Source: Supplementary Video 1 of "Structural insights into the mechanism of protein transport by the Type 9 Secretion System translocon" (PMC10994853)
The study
The authors use cryo-EM, biochemistry, genetics and live-cell imaging to study how the Type 9 Secretion System of the bacterium Flavobacterium johnsoniae exports proteins across the outer membrane.

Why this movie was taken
To follow individual molecules in living cells of SprA, the outer membrane channel protein, and SprE, a lipoprotein needed for secretion. Each is fused to HaloTag and sparsely labelled with Janelia Fluor 646. The HaloTag fluorescence is overlaid on cell outlines inferred from the membrane dye SynaptoGreen. The text cites this movie for HaloTag-SprA, SprE-HaloTag in otherwise wild-type cells, and SprE-HaloTag in cells lacking SprA; the order of clips, any further strains and the display colours are not known from the frames seen. HiLo illumination, 640 nm laser, 50 ms exposure, 300 ms dark time; playback four times real speed. A clock is printed. Scale bar 1 µm.

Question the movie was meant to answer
How do single labelled SprA and SprE molecules behave over time in living cells, and does this differ between strains?

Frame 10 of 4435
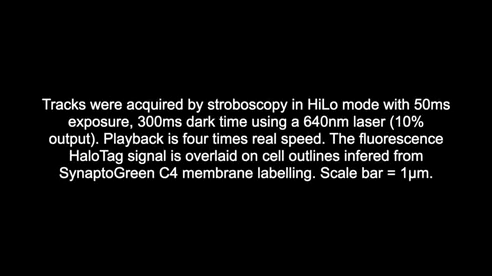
Flavobacterium johnsoniae exports proteins across its outer membrane through the Type 9 Secretion System, including the adhesins it needs for gliding and enzymes such as chitinase. From other work, substrates reach the periplasm through the Sec pathway and then enter SprA, a giant outer membrane β-barrel with a lateral opening through which they can leave. A motor of GldL and GldM in the inner membrane, powered by the proton-motive force, is thought to drive export. SprE is a lipoprotein also required for secretion, presumably held to the membrane by its lipid anchor.

The experiment asks whether these parts wander or stay put. If SprE is bound to SprA, the two should move alike, and removing SprA should free SprE to diffuse; if SprE is held by something else, its motion should change little. Sparse dye labelling of HaloTag lets single molecules be followed. With a 50 ms exposure and 300 ms of darkness, a confined molecule should reappear in nearly the same place, while a freely diffusing one should blur or jump.

No cells are visible yet: this frame carries only the acquisition text, so it says nothing about where either protein sits or how it moves.

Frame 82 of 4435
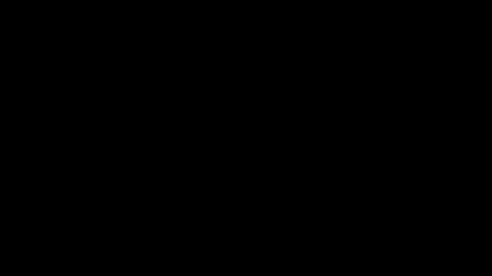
SprA, the outer membrane channel itself, is the first molecule to be followed: a title card naming the halotag-sprA strain has just passed, so the coming clip should show HaloTag-SprA. The current frame is blank between card and clip, with no cell outlines or HaloTag signal, so it is not evidence that SprA is absent or unlabelled.

This clip sets the baseline for judging SprE. A large β-barrel such as SprA would be expected to move slowly; in other Gram-negative bacteria, outer membrane proteins often diffuse little because the membrane is crowded and the barrels contact one another. If SprA also couples to the GldL–GldM motor across the periplasm, it would probably be held more firmly still. Slow motion alone would therefore not separate crowding from anchoring, and nothing about SprA's mobility has been shown yet.

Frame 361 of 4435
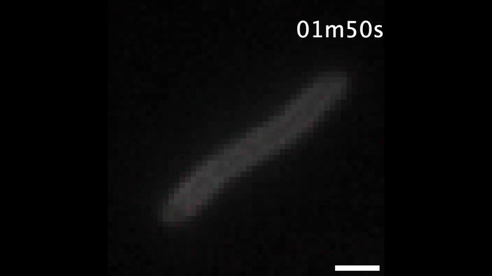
SprA stays put: one labelled channel holds its place on the flank of a roughly 5 µm cell, about half a micrometre from one pole. From 2 s to 1 min 47 s, its HaloTag signal reappears every few seconds within about 0.1 µm, roughly one camera pixel, although it dims at times. Even slow free diffusion, say 0.001 µm²/s, would probably have carried it more than half a micrometre, so SprA is confined, and longer excursions are unlikely to have been missed.

A link to the GldL–GldM motor or another envelope structure could hold SprA there, but a crowded outer membrane could also do so; this molecule alone cannot distinguish them. The cell was apparently not gliding, or the spot would have shifted against its outline.

A faint, broad patch shows farther along the cell body at 15 s, nearly 2 µm from the steady channel, and another at 1 min 35 s, about 1 µm from it. Each is gone within about 3 s, so they could be passing unbound molecules, labels out of focus or background.

The steady signal is lit at 1 min 47 s and gone by 1 min 50 s. The dye has most likely bleached, so the channel may still be there unseen; a long-lived dark state or rotation out of the illuminated layer is also possible.

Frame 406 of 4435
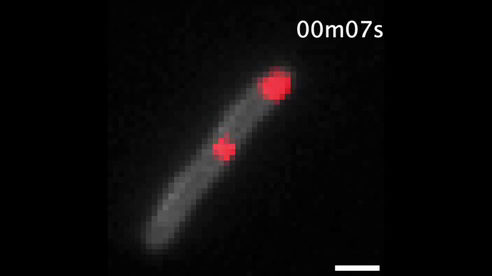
A second cell now shows SprA holding its place at more than one site, assuming this is still the halotag-sprA strain: the clock has restarted, but no new strain name has appeared. Over 7 s, one labelled channel near mid-cell reappears within a pixel of the same spot, while another signal stays by one pole, nearly 2 µm away. Confinement is therefore not peculiar to the cell end. A protein diffusing at 0.01 µm²/s would have moved about half a micrometre; at 0.001 µm²/s the expected shift is under 0.2 µm, so very slow drift is not yet excluded.

The polar signal is broader and brighter at the start and again at 7 s, its centre shifting by only about 0.1 µm. Probably two or more labelled channels sit there and one blinks, though a small local movement is also possible. Each site could be anchored separately, or the crowded membrane could hold both; this interval cannot tell.

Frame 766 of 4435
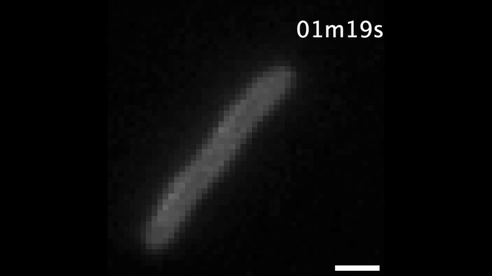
SprA at the cell pole stays confined for over a minute, making the slow drift left open earlier less likely. The polar signal keeps within about 0.15 µm from 7 s to 1 min 7 s, whereas diffusion at 0.001 µm²/s would give nearly half a micrometre. The curved end cap can hide some movement in projection. The mid-cell channel supports the same reading for a shorter time: it stays within about 0.1 µm until 26 s, then goes dark within about 2 s, as expected when a dye bleaches.

The polar signal shrinks from a broad patch to a compact spot and loses about half its brightness, supporting several labelled channels there losing their dyes at different times. Between 39 and 46 s it winks out at least three times, returning in between and again by 47 s, each time within a pixel of the same place. The simplest reading is a blinking dye on a channel that never left, though neighbouring channels lighting up in turn would look similar. It is faint at 1 min 16 s and dark from 1 min 18 s, which could be bleaching or another dark period; neither shows that SprA left. Anchoring and crowding remain unseparated.

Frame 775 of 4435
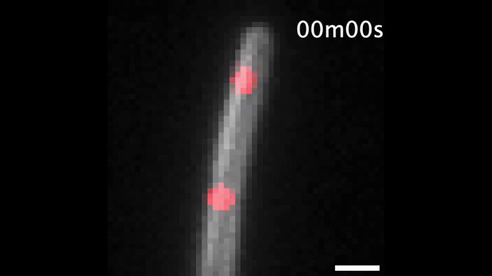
SprA occupies sites well along the body of a third cell. One HaloTag-SprA signal lies about 1.3 µm from the visible pole and another roughly 2.7 µm farther along; the cell runs out of view. Only nine movie frames separate this clock restart from the previous clip, leaving little room for a new title card, so this is probably still the halotag-sprA strain. The signals have not returned to the earlier cell.

With the earlier cells, this suggests that SprA is not restricted to the poles. Sparse labelling hides most channels, however, so the gap between spots is not the spacing between translocons. The two signals are similarly compact, as expected for one or a few molecules each. Diffusion near 1 µm²/s would probably have smeared them during the 50 ms exposure, but much slower motion would not. This first time point therefore cannot show whether these channels are confined.

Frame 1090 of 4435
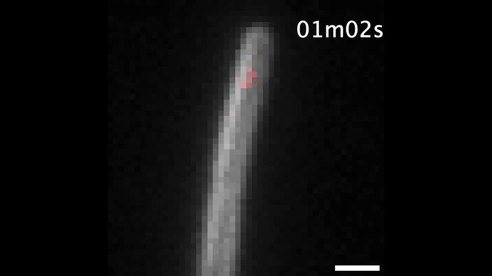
SprA also stays confined along the cell body, assuming this is still the halotag-sprA strain. The channel nearer the pole keeps its distance from that pole for over a minute and shifts across the cell by only about 0.1 µm, roughly a pixel. Diffusion at 0.001 µm²/s would probably have carried it about half a micrometre. The farther channel holds equally still through 21 s, a shorter and weaker test.

The stillness also suggests that SprA is not carried with the gliding machinery: in other work on F. johnsoniae, adhesins such as SprB travel along the cell at micrometres per second. Whether adhesins were moving in this cell is unseen.

The farther signal is bright at 21 s and gone by 30 s, without spreading or reappearing nearby, so its dye most likely bleached. The nearer one stays bright until 53 s, then is dim but in place at 1 min 2 s; several labels bleaching separately, or one dye switching off mid-exposure, could explain this. Anchoring and crowding remain unseparated.

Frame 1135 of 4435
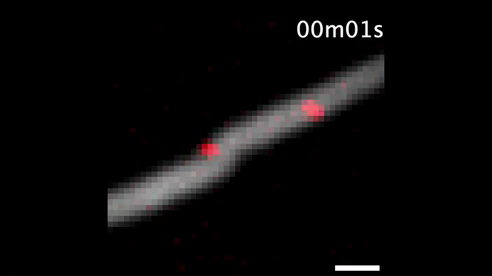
SprE is now the molecule being followed, in otherwise wild-type cells: the sprE-halotag title has just passed. Since this is the first strain change to appear, the three earlier cells were most likely all halotag-sprA. In the last of them, the SprA signal had gone by 1 min 4 s and was still absent a second later, with no spot nearby, so its dye probably bleached while the channel stayed put.

SprE gives two compact signals about 2.5 µm apart along the cell. One sits at the cell edge, beside a bend, as expected for a protein of the envelope; whether the bend is a division site is unclear. The other is slightly broader, perhaps two labels or a little movement during exposure.

A lipoprotein free to diffuse near 1 µm²/s would probably have smeared within 50 ms, but slower wandering would not. One time point cannot show whether SprE shares SprA's confinement; the coming seconds should.

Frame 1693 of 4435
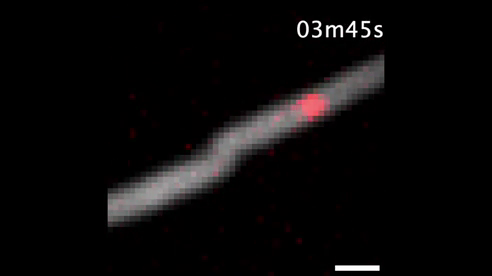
SprE is also confined in otherwise wild-type cells. The signal farther from the bend stays within about 0.1 µm for 3 min 44 s, whereas diffusion at only 0.001 µm²/s would probably have carried it over half a micrometre along the cell. Crowding seems a less ready explanation for a lipoprotein than for a large β-barrel, so SprE is probably bound to something larger. SprA fits, but so could another envelope structure; cells lacking SprA will provide the test.

The other signal is less steady: by 1 min 15 s it has shifted about 0.2 µm along the cell away from the bend. It dims, brightens, then disappears by 2 min 28 s. Local drift, a second label appearing nearby or slight movement of that part of the cell could explain this, since the outline itself looks unchanging. Its loss is probably bleaching. The persistent signal outlasts the earlier SprA signals, perhaps because several labelled SprE molecules share that site.

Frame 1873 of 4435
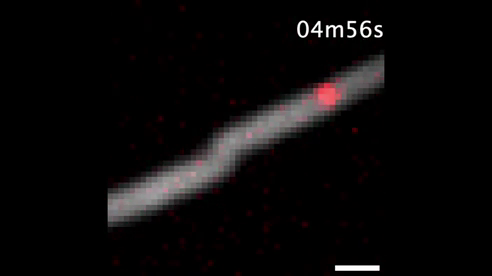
SprE moves for the first time, so the confinement described earlier is persistent but not permanent. The surviving SprE signal shifts about 0.15 µm away from the bend by 3 min 55 s, holds within a pixel through 4 min 30 s, then turns up roughly 0.35 µm farther on by 4 min 43 s and is still close to there at 4 min 56 s. It stays compact, and the old site is empty.

A stepwise shift after minutes of stillness fits SprE travelling with the structure that holds it, or briefly letting go and being recaptured. The whole cell may also have slid along its axis: the outline is identical throughout and may be a still image, and no second spot remains as a reference. One label bleaching while a neighbour lights up is also possible. Averaged over five minutes, SprE is still very slow, so it probably remains bound to something large.

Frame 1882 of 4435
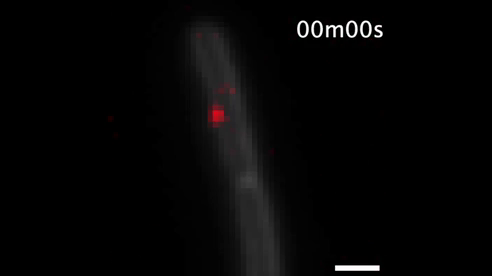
SprE appears at a single clear site in a new cell, about 2 µm from the visible pole and nearer one flank than the midline. Only nine movie frames separate this clock restart from the last clip and no strain name has appeared, so SprA is probably still present and this is a second example of SprE-HaloTag in otherwise wild-type cells. The off-centre position fits a protein in the cell envelope, and like the earlier SprE signals it is not confined to a pole.

The signal is compact, so this SprE did not travel far during the 50 ms exposure. A few faint pixels lie about 0.6 µm nearer the pole; they could be a second label out of focus or moving during the exposure, or just background. The clock still reads zero, so confinement is untested here. The previous cell's signal was still lit at its last time point, leaving the cause of its late shift unresolved.

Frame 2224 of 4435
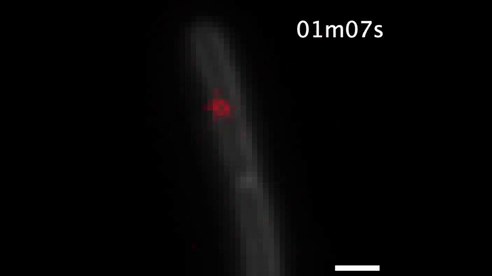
SprE is confined in this cell too, assuming this is still SprE-HaloTag with SprA present. Over 67 s its signal stays at one site on the same flank, ending only about 0.2 µm, less than two camera pixels, closer to the pole. Diffusion at 0.001 µm²/s would probably have carried it nearly half a micrometre, so this supports the earlier SprE result, though one molecule moving that slowly could by chance end up this close. No jump like the one in the previous cell is seen.

The signal is compact through 45 s, then more diffuse at 56 s and 1 min 7 s, with little change in its centre. SprE might be wobbling locally during the exposure, or a second label may have lit up beside it; that part of the cell shifting out of focus would also spread the light. The faint pixels nearer the pole had gone by 10 s, so they give no evidence of a second SprE site.

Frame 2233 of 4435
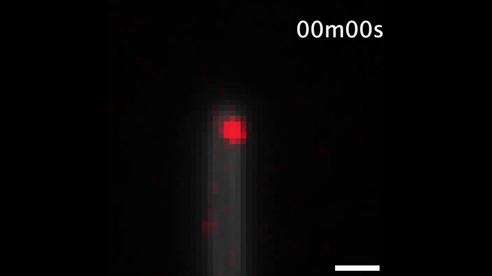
SprE sits close to a cell pole in a new cell, its bright, compact signal lying about half a micrometre from the tip and slightly to one side of the midline. The clock has restarted only nine movie frames after the previous cell and no strain name has appeared, so this is probably a third example of SprE-HaloTag with SprA present. With the earlier mid-body signals, it suggests that SprE, like SprA, can occupy both polar and lateral sites, though sparse labelling cannot show which it favours.

Several labelled SprE molecules may share the polar site, but brightness is a weak guide because the display scaling may differ between clips. A faint patch on the opposite flank, about 2 µm farther along, could be another SprE that is out of focus or moving during the exposure, or just background like the stray pixels outside the cell.

Confinement is untested at time zero. The previous cell's signal was still lit when last seen, so its broadening remains unexplained.

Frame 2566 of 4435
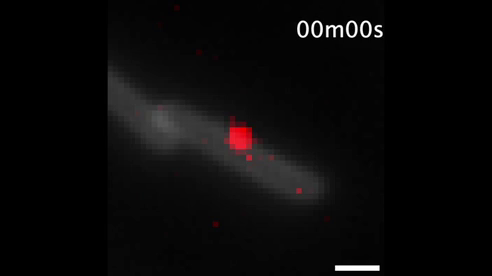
SprE at the pole stays confined in this cell, which still has SprA. It shifts only about 0.1 µm away from the tip, roughly a pixel, over 58 s, and it stays bright and compact throughout, although the rounded cap could hide some movement. It then vanishes between 58 s and 1 min and is still dark at 1 min 1 s. Its loss from near full brightness in one step fits a single dye bleaching, and weakens the idea that several labelled SprE molecules shared the site.

The faint patch on the opposite flank was gone by 10 s. Another appears at 22 s, near the midline about 1 µm from the polar signal, and is gone within about 2 s. These could be glimpses of unbound SprE smeared by diffusion during the exposure, but out-of-focus labels or background are equally possible.

A title card then names sprE-halotag ΔsprA, so the comparison has reached SprE in cells lacking SprA. In the first of these cells a compact SprE signal sits on one flank about 2 µm from the visible pole. Stronger membrane-dye signal at a bend nearly 2 µm beyond it may mark a division septum or a junction between two cells. SprE's mobility without SprA is still untested.

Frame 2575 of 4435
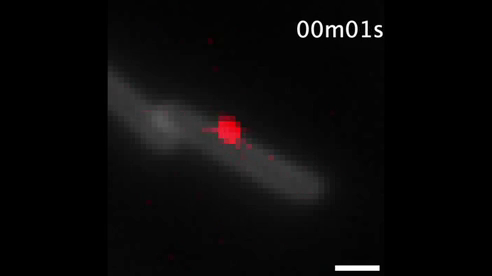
SprE is already moving in this cell without SprA, unlike the confined SprA and SprE seen so far. In about 1 s, its HaloTag signal shifts roughly 0.3 µm (more than two pixels) along the flank, away from the visible pole and toward the bend. The earlier SprE shift of similar size, in a cell with SprA, came only after minutes of stillness.

If this is diffusion, one step gives only an order of magnitude, a few hundredths of a µm²/s, well above the 0.001 µm²/s that the confined molecules barely reached. The signal stays compact, as expected, because motion at that rate would add under 0.1 µm of blur in 50 ms.

SprE that has lost its attachment to SprA, or to a complex that SprA assembles, would behave like this. The whole cell sliding under a still outline would look the same over one step, and a single step could be exceptional. Continued back-and-forth movement would favour diffusion.

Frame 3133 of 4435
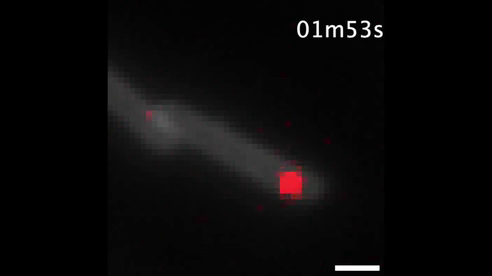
SprE without SprA roams through the envelope in this cell, unlike the near-stationary SprA and SprE seen before. It moves a little farther toward the bend, reverses from about 10 s, and covers about 2 µm toward the visible pole by 47 s, crossing from one flank to the other on the way. The reversal and sideways movement favour diffusion around the curved envelope over steady transport, and cell sliding alone does not readily explain them.

SprE is not held at the pole. It stays near the tip from about 44 to 57 s, wanders about 1 µm back along the cell and across to the first flank by 1 min 3 s, returns to the pole by 1 min 18 s and leaves again within about 5 s. At 1 min 53 s it is some 0.7 µm from the tip. The short stays near the tip are what a random walk beside a closed end would produce.

Diffusion along the cell is about 0.01 µm²/s, so the earlier single-step estimate was probably several-fold too high. This is what SprE freed from SprA should look like, although it is still slow for a lone lipoprotein; residual partners or a crowded membrane could brake it.

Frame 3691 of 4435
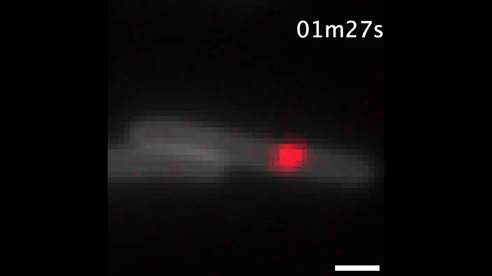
SprE without SprA wanders freely in both cells, with no lasting tether of the kind that holds SprA and SprE in the earlier clips. In the previous cell it drifts away from the pole and back to the first flank between 1 min 53 s and 2 min 12 s, then vanishes from full brightness by 2 min 14 s, probably as a single dye bleaches.

In a new cell, lying against a neighbour, SprE explores almost the whole length of the cell, about 5 µm. It reaches one pole at 10 s, is near the other by 31 s, and stays in that half for about 25 s. It then crosses about 3 µm in 5 s, from near that pole at 53 s to beyond mid-cell at 58 s, is back by 1 min 7 s, and sets off again from 1 min 20 s, covering more than 3 µm by 1 min 27 s. Intermediate positions are caught along these runs, so one wandering molecule explains them better than different molecules lighting in turn. The signal sometimes dims for a moment, perhaps when SprE is on the far side of the cell or the dye blinks.

Diffusion along the cell is near 0.1 µm²/s, roughly tenfold faster than in the previous cell, though the cell ends make this rough. Single molecules of SprE without SprA therefore differ widely, perhaps because some still carry partners.

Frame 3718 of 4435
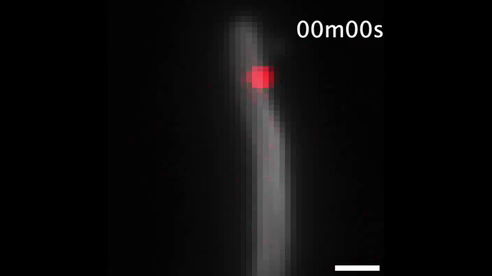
SprE in the previous cell probably goes dark by bleaching rather than escaping. Its HaloTag signal is bright at 1 min 27 s, falls to a faint patch about 0.1 µm away within roughly a second, and is absent by 1 min 30 s with no bright spot elsewhere in the cell. Dye loss partway through an exposure fits this, though a dark state or movement out of focus could also contribute.

In a new cell, one compact signal lies on the flank, about 1.3 µm from the visible pole, where the cell bends. The cut leaves no room for a title card, so this is again SprE without SprA. SprE shifts less than a pixel in under a second, whereas diffusion at 0.1 µm²/s would typically give 0.2–0.4 µm. That hints at slower motion here, but one short step could be small by chance, so neither capture nor a return to the anchored state is shown.

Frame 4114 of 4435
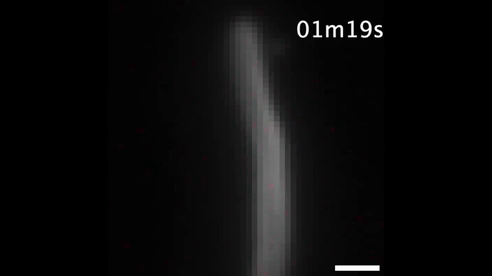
SprE without SprA is mobile in this cell too, so its nearly still first second did not mean it was anchored. By 13 s it has moved about 0.9 µm away from the visible pole and crossed to the opposite flank, and by 16 s it is back across the cell. It moves on to about 1.2 µm from its start, then reverses by about 0.3 µm toward the pole between 31 and 40 s. From there it shuttles across the width of the cell by about 0.3 µm while its distance from the pole changes little, until about 54 s, and then works its way another 0.5 µm along by 1 min 17 s. The repeated flank crossings and the reversal favour a random walk in the curved envelope over directed transport or whole-cell sliding.

Diffusion along the cell is roughly 0.005 µm²/s, a little below the first cell without SprA and far slower than the second. SprE never stops for long here, so the low rate looks like persistent drag rather than repeated capture, perhaps from other envelope components that still bind it.

The signal is at full brightness at 1 min 17 s and gone at 1 min 19 s, most likely because a single dye bleached.

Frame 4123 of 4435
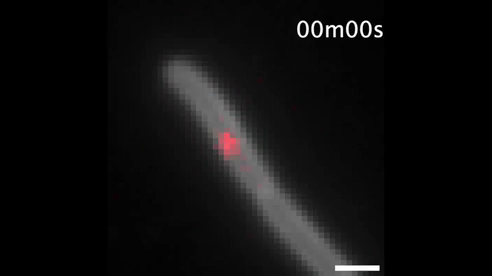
SprE sits mid-body in another new cell without SprA, about 2.3 µm from the visible pole and a little toward one flank, as expected for a protein of the cell envelope. The previous cell's signal had not returned when last seen, and the cut leaves no room for a title card, so the strain is unchanged.

The HaloTag signal is somewhat broad, about 0.5 µm across, with a few faint pixels trailing roughly 0.6 µm farther from the pole. Motion during the 50 ms exposure, a second label nearby or slight defocus could each broaden it, and the faint pixels may be background. Diffusion at the roughly 0.005 µm²/s estimated for the previous cell would add almost no blur, so the signal's shape is a poor test of tethering.

The pattern does not change while the clock reads zero, probably because this is a single exposure, so mobility is untested. Moves of half a micrometre or more within the next minute would match the other mobile cells.

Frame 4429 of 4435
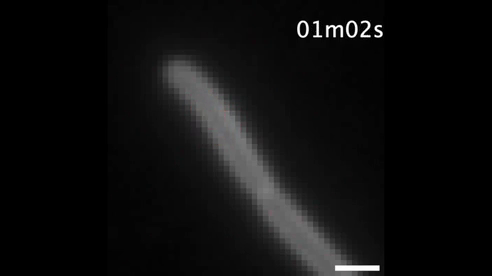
SprE wanders here as in the other three cells without SprA, meeting the prediction of half-micrometre moves within a minute. It first steps about 0.4 µm away from the visible pole, turns, and travels about 1.5 µm past its start toward that pole by 10 s in a chain of shorter moves. It reaches the pole region at 14 s, is on the opposite flank by 20 s, and is back about 1.5 µm along the cell by 38 s. It does not settle: between 41 and 50 s it goes about 0.4 µm toward the pole and returns, and at 58 s it makes another excursion of about 0.6 µm. That back-and-forth and the flank crossing point to diffusion in the curved envelope, at roughly 0.02 µm²/s along the cell. The signal is bright at 1 min and gone by 1 min 2 s, most likely by bleaching.

SprE is therefore still when SprA is present and mobile when SprA is deleted, so SprA is what keeps SprE still, either by binding it or by assembling a larger complex that does. A related bacterium offers a parallel: in Porphyromonas gingivalis the SprE homologue PorW binds the SprA homologue Sov, and its large complexes depend on Sov (PMC8754138). The movie cannot show what holds SprA itself.

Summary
The Type 9 Secretion System carries proteins out through SprA, an outer membrane channel, with help from the lipoprotein SprE. In three HaloTag-SprA cells, SprA stayed at polar and lateral sites, shifting only about 0.1–0.2 µm over about half a minute to nearly two minutes until the dyes went dark. In three SprE-HaloTag cells that still have SprA, SprE was nearly as still: one signal stayed within about 0.1 µm for 3 min 44 s, then shifted in two steps of about 0.15 and 0.35 µm. In four SprE-HaloTag ΔsprA cells, SprE crossed between flanks, reversed repeatedly and explored about 1.7–5 µm of cell length within 1 to 2 min, as expected for diffusion in the curved envelope. The simplest model is that SprE normally rides in a large, confined complex that depends on SprA. What confines SprA, whether a link to the GldL–GldM motor, another structure or crowding, remains unseen. In other work on F. johnsoniae, SprA foci are described as static while some GldL foci move (PMC8986121), so a fixed link to every motor is not a given.

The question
The movie answers it for these examples. SprA is confined (frames 361, 766, 1090), and SprE is similarly confined when SprA is present (frames 1693, 2224, 2566), despite one late shift (frame 1873). A title card names sprE-halotag ΔsprA before the last four cells, where SprE wanders widely (frames 3133, 3691, 4114, 4429). Typical shifts over 1.6 s are 0.15–0.4 µm without SprA, against 0.02–0.04 µm over 1.6–3 s for the confined signals, close to what locating error alone would give. Diffusion along the cell is about 0.005–0.1 µm²/s without SprA, and below about 0.0005 µm²/s for confined SprA or SprE. The contrast separates the strains cleanly, but the clips are few and probably chosen as examples, so they do not give the fraction of molecules in each state.

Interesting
First, confined SprE shifted about 0.35 µm after minutes of stillness (frame 1873), passing through an intermediate position. The whole complex may have moved, or SprE may have let go and been recaptured. Confidence is low, because cell sliding could mimic it; the intermediate position makes a label swap less likely. Two-colour tracking of SprA and SprE with live outlines would test this.

Second, SprE molecules without SprA differ: about 0.005–0.02 µm²/s along three cells but near 0.1 in another (frame 3691), without long pauses. Some SprE might be alone and some in residual complexes. In Porphyromonas gingivalis the homologue PorW also binds the PorN ring protein, but the part of PorW that does so is missing from F. johnsoniae SprE (PMC8754138), so other partners may be needed. Confidence is low to moderate, with one track per cell. Step-size distributions from many tracks, and deletion of candidate partners, would test this.

Third, a polar SprA signal shrank from a broad patch to a compact spot, lost about half its brightness and winked off and on several times in place (frame 766), suggesting several labelled channels close together. Translocons may cluster, but one changing signal is weak evidence. Counting bleaching steps, or super-resolution imaging with denser labelling, would test this.

